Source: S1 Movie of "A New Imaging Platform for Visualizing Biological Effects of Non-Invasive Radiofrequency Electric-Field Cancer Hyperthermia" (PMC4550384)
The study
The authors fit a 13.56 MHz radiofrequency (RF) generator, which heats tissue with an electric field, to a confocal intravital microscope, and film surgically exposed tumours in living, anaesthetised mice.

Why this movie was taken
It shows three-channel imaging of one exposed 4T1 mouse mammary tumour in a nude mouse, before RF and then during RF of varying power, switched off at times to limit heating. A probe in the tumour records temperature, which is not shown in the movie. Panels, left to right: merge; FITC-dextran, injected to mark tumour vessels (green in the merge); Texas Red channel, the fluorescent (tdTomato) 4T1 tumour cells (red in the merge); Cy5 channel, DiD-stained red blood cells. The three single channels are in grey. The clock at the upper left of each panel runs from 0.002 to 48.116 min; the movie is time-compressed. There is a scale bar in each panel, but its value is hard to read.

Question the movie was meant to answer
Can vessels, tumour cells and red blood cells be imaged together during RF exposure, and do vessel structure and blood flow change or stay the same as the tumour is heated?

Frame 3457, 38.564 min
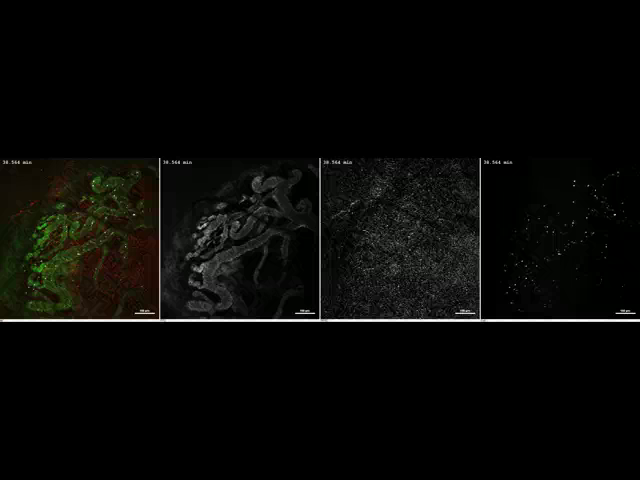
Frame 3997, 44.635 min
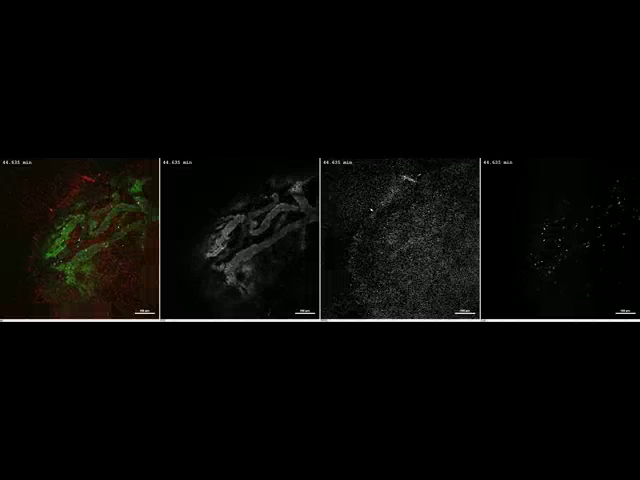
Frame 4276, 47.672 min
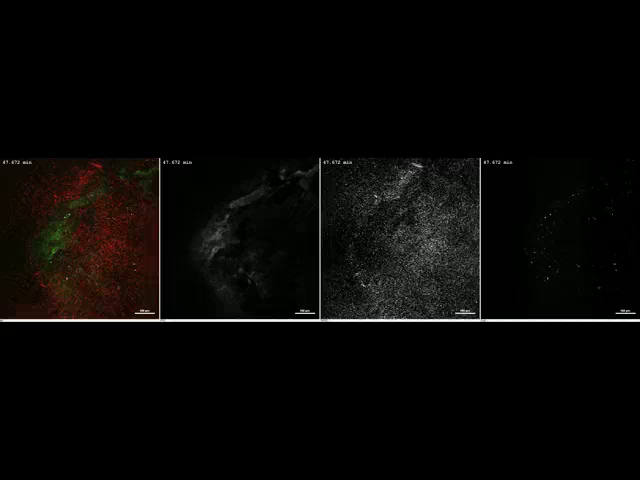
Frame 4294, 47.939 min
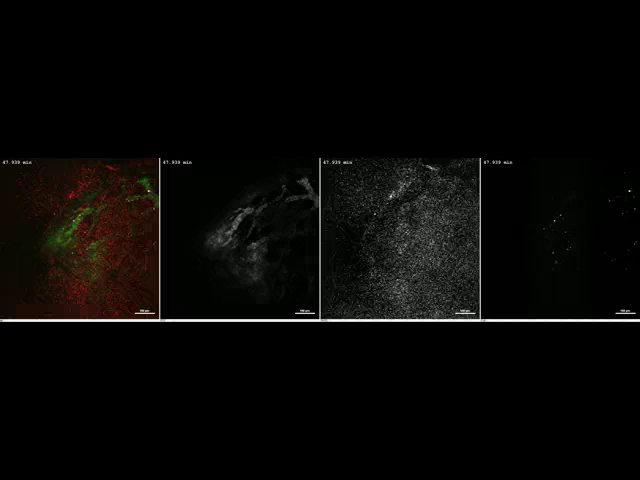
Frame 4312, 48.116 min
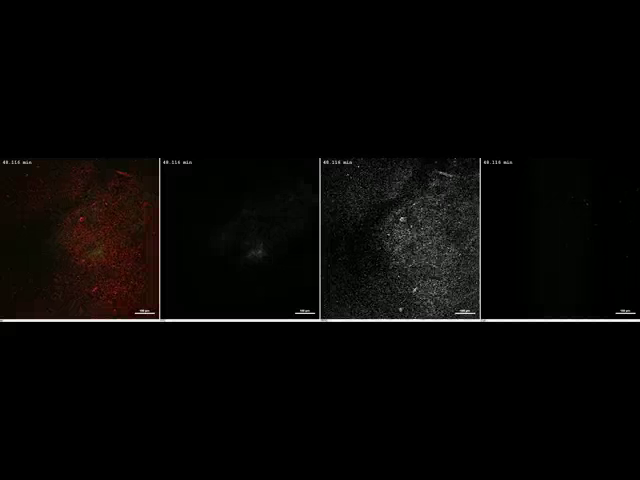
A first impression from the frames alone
Red cells stall late while the vessels stay open and tracer-filled. Seen: until about 44 min nearly all DiD cells are replaced between views five seconds apart. By 45.8-46.1 min about half stay put or creep, and by 46.6-47.0 min 70-80 per cent stay. Dextran still fills tubes of recognisable shape, so flow stops before any visible collapse. Known: strong heating can cut tumour flow and stack red cells. Inference: the graded onset suggests rising resistance (stiffened or aggregated red cells, plasma loss, raised tissue pressure) or falling inflow, not sudden closure. Labelled cells sticking to the wall while unlabelled blood moves is an untested alternative. RF timing, pulse and temperature are not shown.

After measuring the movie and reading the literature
Red cells stop mainly where tracer is lost
Late in heating, 55 of 75 labelled red-cell sightings stay put for five seconds, but 48 of those 55 lie where the vessel tracer can no longer be seen, and within the shrinking vessels that still hold tracer only 7 of 20 stay; the paper already reports the flow shutdown.

Labelled red cells do slow down and stand still late in this movie, but mostly not where the first reader placed them.

Pooled over registered views about five seconds apart, the share of red-cell sightings that stay put is 393/2694 (0.15) in the first nine minutes, 599/2835 (0.21) at 26-30 min, 50/98 (0.51) at 45.2-46.2 min and 55/75 (0.73) at 46.5-47.1 min. Chance is 0.01-0.07, and frozen frames are excluded because noise in the tumour-cell panel keeps changing.

The decisive test splits cells by visible tracer. At 46.5-47.1 min only 7/20 sightings inside dextran-filled tubes stay, against 48/55 outside; at 47.1-47.6 min it is 14/29 against 41/54. This holds for every mask margin and spot threshold tried. The same few cells are counted in successive views, and cells outside tracer already stayed more often at 26-30 min (202/588 against 397/2247). The '70-80 per cent' figure is therefore largely a group of still cells where tracer is lost. Inside tubes there is real slowing, from 0.16-0.18 to 28/63 (0.44) at 45.2-46.2 min, but not a complete stop.

Nor do the vessels stay unchanged. The main trunk narrows from about 8 to 5 px between 42-43 and 46 min, then tubes become thin and broken. Focal drift may add to this.

One measurement disagrees. Fine tracer texture deep in the lumens becomes stable at 46.5-47.1 min (0.82), as if blood there had stopped. But it also scored 0.68 when cells were plainly moving, and was 0.54 at 45.2-46.2 min, so it cannot settle the matter. Whether unlabelled blood stops remains open, as do the cause (clotting, stiff cells, plasma loss, pressure, systemic failure) and the position of the still cells (dextran-free vessels, other depths, or outside vessels). Pulse, an unheated vessel and a sham mouse would be needed and are absent. This is one tumour.

The paper already reports narrowing and stagnation in this movie, and shutdown at 43 °C or above is known. What remains is a caution. The text gives 44 °C, but its plot shows 44-45 °C near 10 and 13.5 min, when turnover is normal (185/1141 and 181/1160 stay), and about 51 °C at 45.7 min, when about half still move.

Verdict: a reported heat shutdown, with the 'open, tracer-filled vessels' part not supported.

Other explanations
1. Flow stops first in open, tracer-filled vessels (first reader): about 10%. For: at 44.9-46 min in-tube stay is 0.31-0.44 while tubes are continuous; texture 0.82 later. Against: 7/20 in-tube later, and the trunk is already narrowing.
2. Changing sample: the pooled rise partly reflects loss of moving, in-tube cells from view, leaving a static group outside tracer that already stayed more often at 26-30 min (0.34 against 0.18). About 60% as a major contributor to the 0.7-0.8 figure. In-tube stay still doubles (0.16-0.18 to 0.44), so it is not the whole effect.
3. Labelled cells stuck to walls, or lying outside vessels: not excluded, about 20%. No brightfield or wall marker. Those outside tracer may be in dextran-free vessels, in deeper or shallower vessels, or extravasated; the movie cannot tell.
4. Focal drift explains tracer loss and narrowing: about 25% as a contributor; the plane changes between views. Paper's Fig 5H shows the same narrowed tubes but is the same recording, so it is not independent.
5. Falling systemic inflow or death: about 20% as a contributor; no pulse, unheated vessel or sham, so this needed test cannot be run.
6. Compression, repeated frames or misregistration: under 3%.

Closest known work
Nearest: PMC4550384 (source, opened): same movie and event; left as new are only the counts, the in-tracer against outside-tracer split, and the temperature mismatch.
PMC10000497 (passages opened): review; tumour blood flow is often shut down at 43 °C or above for 60 min by intravascular, wall and extravascular events; no cell time course in the passages read.
PMC4927593 (passages opened): RF plus intravital imaging of 4T1; an irregular vessel swells and bursts at about 45 °C; no red-cell arrest in passages read.
PMC3928046 (passages opened): DiD red cells tracked after mild hyperthermia; shear rate rises at 5 h, no shutdown in passages read.
PMC1977348 (passages opened): tumour flow in heated nude mice by hydrogen diffusion; strong falls at 43.5 °C with added drugs; bulk measure.

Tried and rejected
Global dextran texture was uninformative (0.6-0.75 throughout). Deep-lumen texture was used in my first draft as support for whole-blood arrest; the patch control shows it can also be high with moving cells, so it no longer carries the claim. Whole-field skeleton width showed no trend (4.5-5.7 px). Trunk width before 44.8 min and after 46.5 min is unreliable because of view shifts. Long-lag persistence before the stall was mostly blocked by drift; that call's figure failed and was redrawn in a check. In S2, texture rose to 0.67-0.73 only after vessel area fell to about 2,000-3,000 px, so it may mark collapse remnants rather than stasis. Searches for heat-stiffened red cells near 48-50 °C found no matching open paper.

